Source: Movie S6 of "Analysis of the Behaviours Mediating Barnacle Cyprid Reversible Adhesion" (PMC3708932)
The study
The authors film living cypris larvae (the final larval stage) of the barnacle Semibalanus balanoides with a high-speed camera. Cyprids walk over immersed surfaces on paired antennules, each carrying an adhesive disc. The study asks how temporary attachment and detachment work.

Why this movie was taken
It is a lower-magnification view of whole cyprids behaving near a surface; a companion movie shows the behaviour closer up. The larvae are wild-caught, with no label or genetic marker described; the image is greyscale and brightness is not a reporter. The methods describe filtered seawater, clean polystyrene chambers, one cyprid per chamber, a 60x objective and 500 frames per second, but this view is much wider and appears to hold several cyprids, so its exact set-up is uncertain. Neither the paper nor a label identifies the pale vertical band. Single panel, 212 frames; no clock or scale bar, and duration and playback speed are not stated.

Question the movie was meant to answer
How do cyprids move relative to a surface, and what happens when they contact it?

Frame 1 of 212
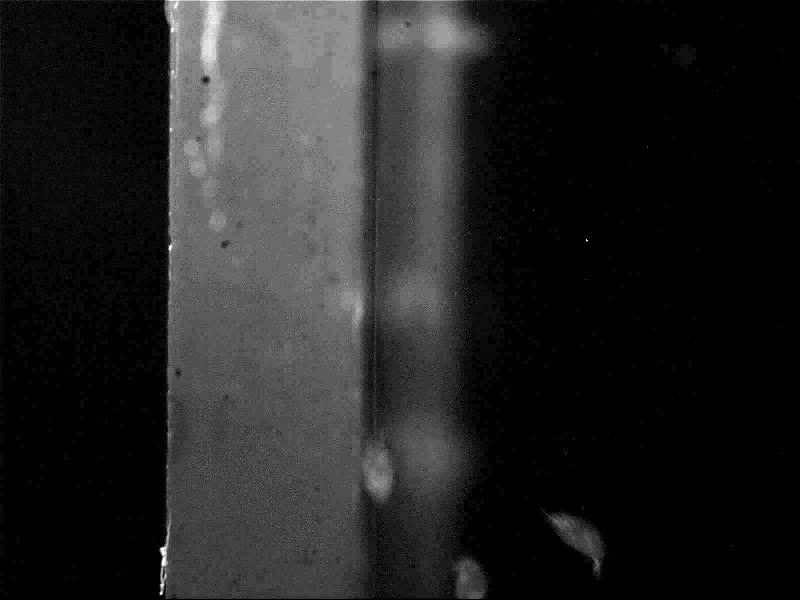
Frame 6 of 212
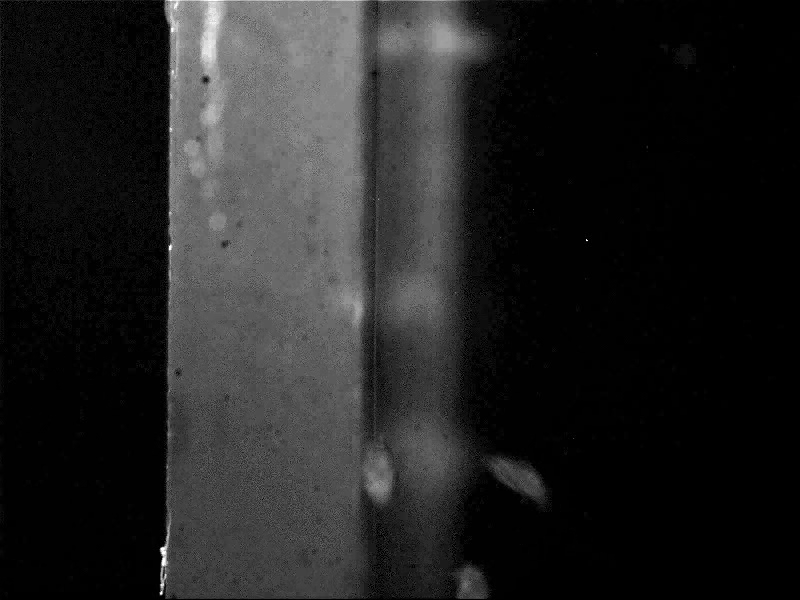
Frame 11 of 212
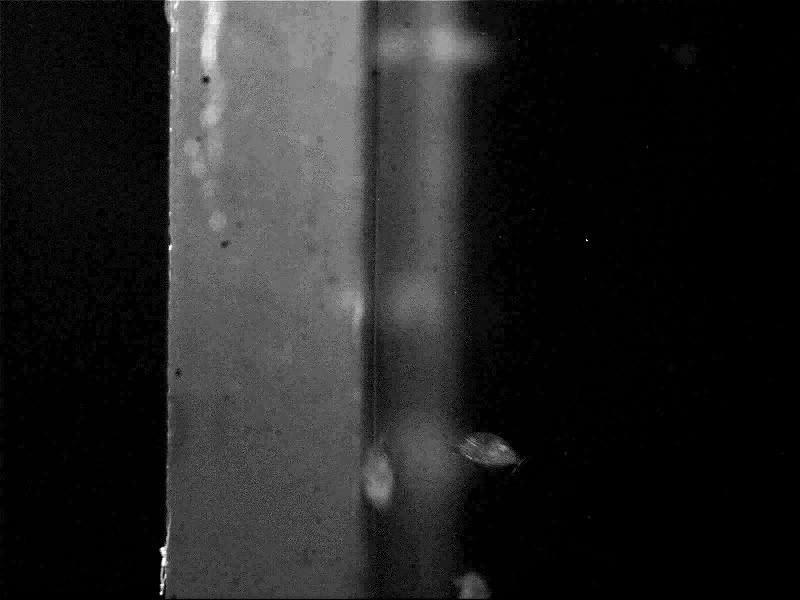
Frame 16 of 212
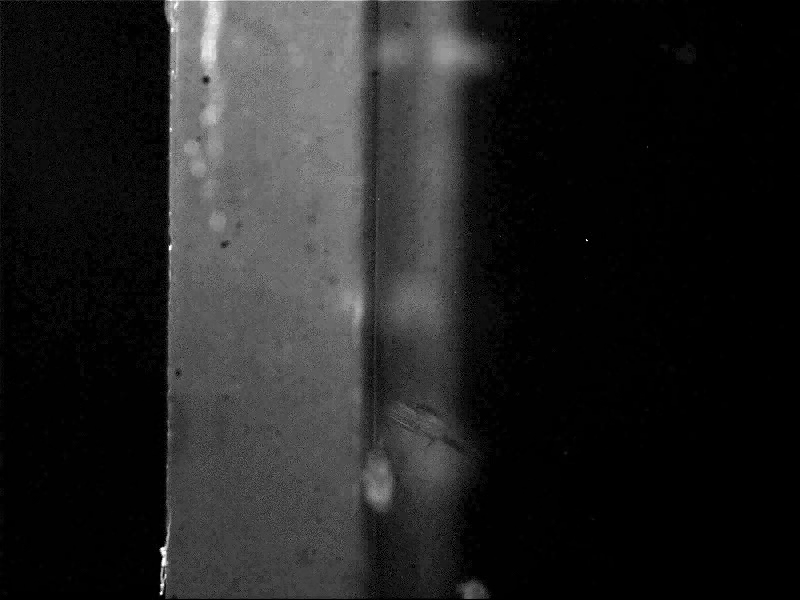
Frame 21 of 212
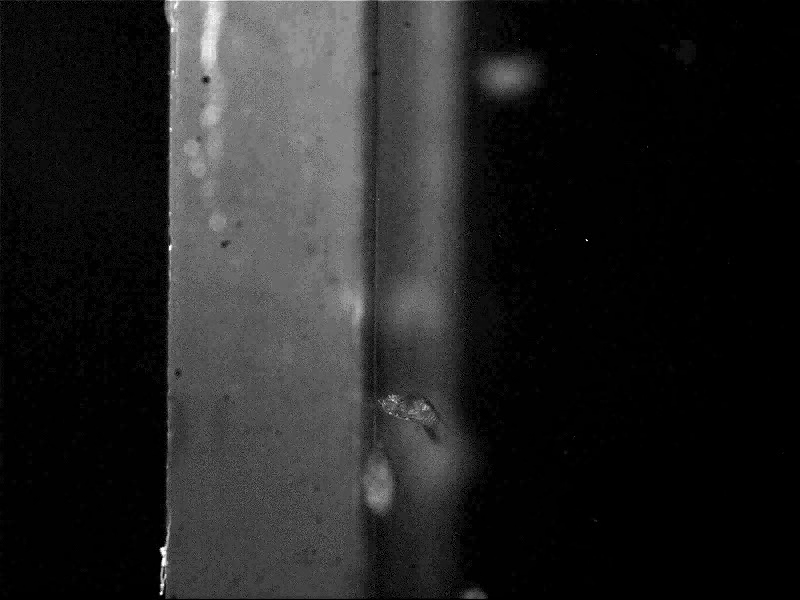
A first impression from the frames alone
Passive slip is slower beside the surface than away from it, a possible sign of weak adhesive drag. Seen: with limbs spread or folded and the body off the margin, the sharp cyprid slips along the surface roughly twice as fast per frame as when it lies close to the margin at the end. Its final pace resembles that of the neighbours lying along the margin. Knowledge: a slender body sinking lengthwise should fall somewhat faster than one lying across its path, and spread setae should add drag. Here the larva lying across the path with limbs out slips faster, so posture alone predicts the wrong order. Inference: something near the surface slows larvae without stopping them. Hydrodynamic wall drag is the plain explanation. A sliding antennular tip or secretion acting as a viscous brake is the more interesting one, and would be a graded state between free and attached. Residual stroke-driven motion may inflate the faster rate.

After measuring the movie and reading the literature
Slow slip is mostly post-stroke speeding up
One barnacle larva seems to slip slowly beside the surface at the end of the movie, but it is speeding up throughout after an upward swimming stroke, so its slowness is not a steady pace and gives no clear sign of sticky braking.

First, what could not be tested: distance from the wall in depth, larvae with still limbs or no antennules, and a bout long enough to reach a steady speed beside the surface. Cause is therefore inferred; only time courses are shown, mostly for one larva.

Cyprids sink between upward strokes. The first reader saw the sharp larva slip about half as fast beside the surface as away from it, and asked about weak adhesive drag.

As an average, this is right: 0.72 px/frame in frames 186-209 against 1.61 in 113-140. But it is not a pace. Of the larva's 7 sinking bouts, 4 are fast and 3 slow, and all 3 slow bouts are still speeding up when they end. The final one starts at zero after a strong upward stroke, climbs to 1.21, and is cut short by the next stroke. A constant speed fits much worse than a rise to a plateau (BIC -41 against -138), and that plateau, extrapolated, is 1.27-1.62 px/frame. An inertia estimate gives a comparable time scale only if the movie was filmed at 500 frames per second, which is unstated.

Evidence against this reading is real. Speed also rises with tip gap outside the final bout: 0.73, 0.82, 1.18 and 1.49 px/frame as the gap widens from under 4 to 12-16 px. Gap and time since stroke rise together, so wall drag cannot be separated. In 153-170 the larva went from 0 to 1 px/frame in about one frame against 15 in the final bout, probably through a limb push. I therefore put stroke recovery as the main cause at about 70%.

Adhesive braking has little support. The tip lags by about 2 px and stays within 3 px of the margin until about frame 203, so contact is not excluded. But it moves away sideways, and front and rear of the body fall 15.4 and 15.9 px rather than swinging about it.

Four of 4 tracked neighbours at the margin slip at 0.4-0.8 px/frame over long stretches, which stroke recovery cannot explain. Wall drag is plausible, but they are blurred, and a larva projected further out is slow too. Drift is about 0.1 px/frame.

The paper names the behaviour bumping, contact without adhesion; I found no slip speeds there or in Figures 1-4. S7 alone of 3 movies opened shows a related speeding-up. Hop-and-sink in cyprids is described and modelled in PMC13561081; what remains new is one descriptive speed curve.

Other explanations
1. Hydrodynamic wall drag. For: speed rises with tip gap outside the final bout too (0.73, 0.82, 1.18, 1.49 px/frame); 4 of 4 neighbours at the margin slip slowly and long. Against: gap and time since stroke are confounded; neighbours' depth and size are unknown; blurred D is slow though projected further out; the extrapolated plateau leaves a deficit of up to about a quarter, possibly none. Main cause in the sharp larva about 25%, contributor perhaps 50%; in neighbours about 60%.
2. Adhesive or sliding-tip brake. For: tip within about 3 px of the margin until about frame 203, and it lags the body by about 2 px. Against: zero speed is explained by the end of the upward stroke; the tip moves away sideways; the body does not swing about it (front and rear fall alike). About 3-5%.
3. Body angle and folded limbs: predict faster sinking, so cannot cause the slow start.
4. Limb recovery pushing the body in fast bouts: likely at their start (0 to 1 px/frame in about 1 frame); later speeds hold at 1.5-1.75 for 15-25 frames. Not separable without still-limbed larvae.
5. Flow or camera drift: speck drift is about a tenth of the fast speed.

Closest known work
Nearest: PMC13561081 (opened, passages): cyprids alternate swimming and sinking, modelled with drag, added mass, inertia and history force. Same: unsteady hop-and-sink mechanics. Differs: Amphibalanus amphitrite, bulk or air-water interface; no solid-wall slip in the passages read. Left as new: only a descriptive speed curve for one larva beside a wall.
PMC4875145 (opened, passages): S. balanoides near glass, passive sinking towards the surface; no slip against gap.
PMC5378130 (opened, passages): cyprid tracking; keyword passages gave nothing on slip.
PMC3708932 (source, opened): bumping without adhesion.
PMC10336373 (not opened, abstract only): copepod swim-and-sink.

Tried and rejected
Energy-threshold and raw template tracking locked onto fixed-pattern noise. Segmentation angle was rejected as evidence of rotation because front and rear patches fell together. The first speck track was on the wrong spot and was redone. Row-profile tracking of blurred C and D is biased by static background; the shear method under-read the sharp control (1.28 against about 1.6). The matched-gap comparison was run to separate gap from time since stroke; it did not, because they rise together and few points overlap. My earlier argument from equal tip gap at frame 158 is withdrawn as decisive: the gap there (9-12 px) is matched only by the last few final-bout points.

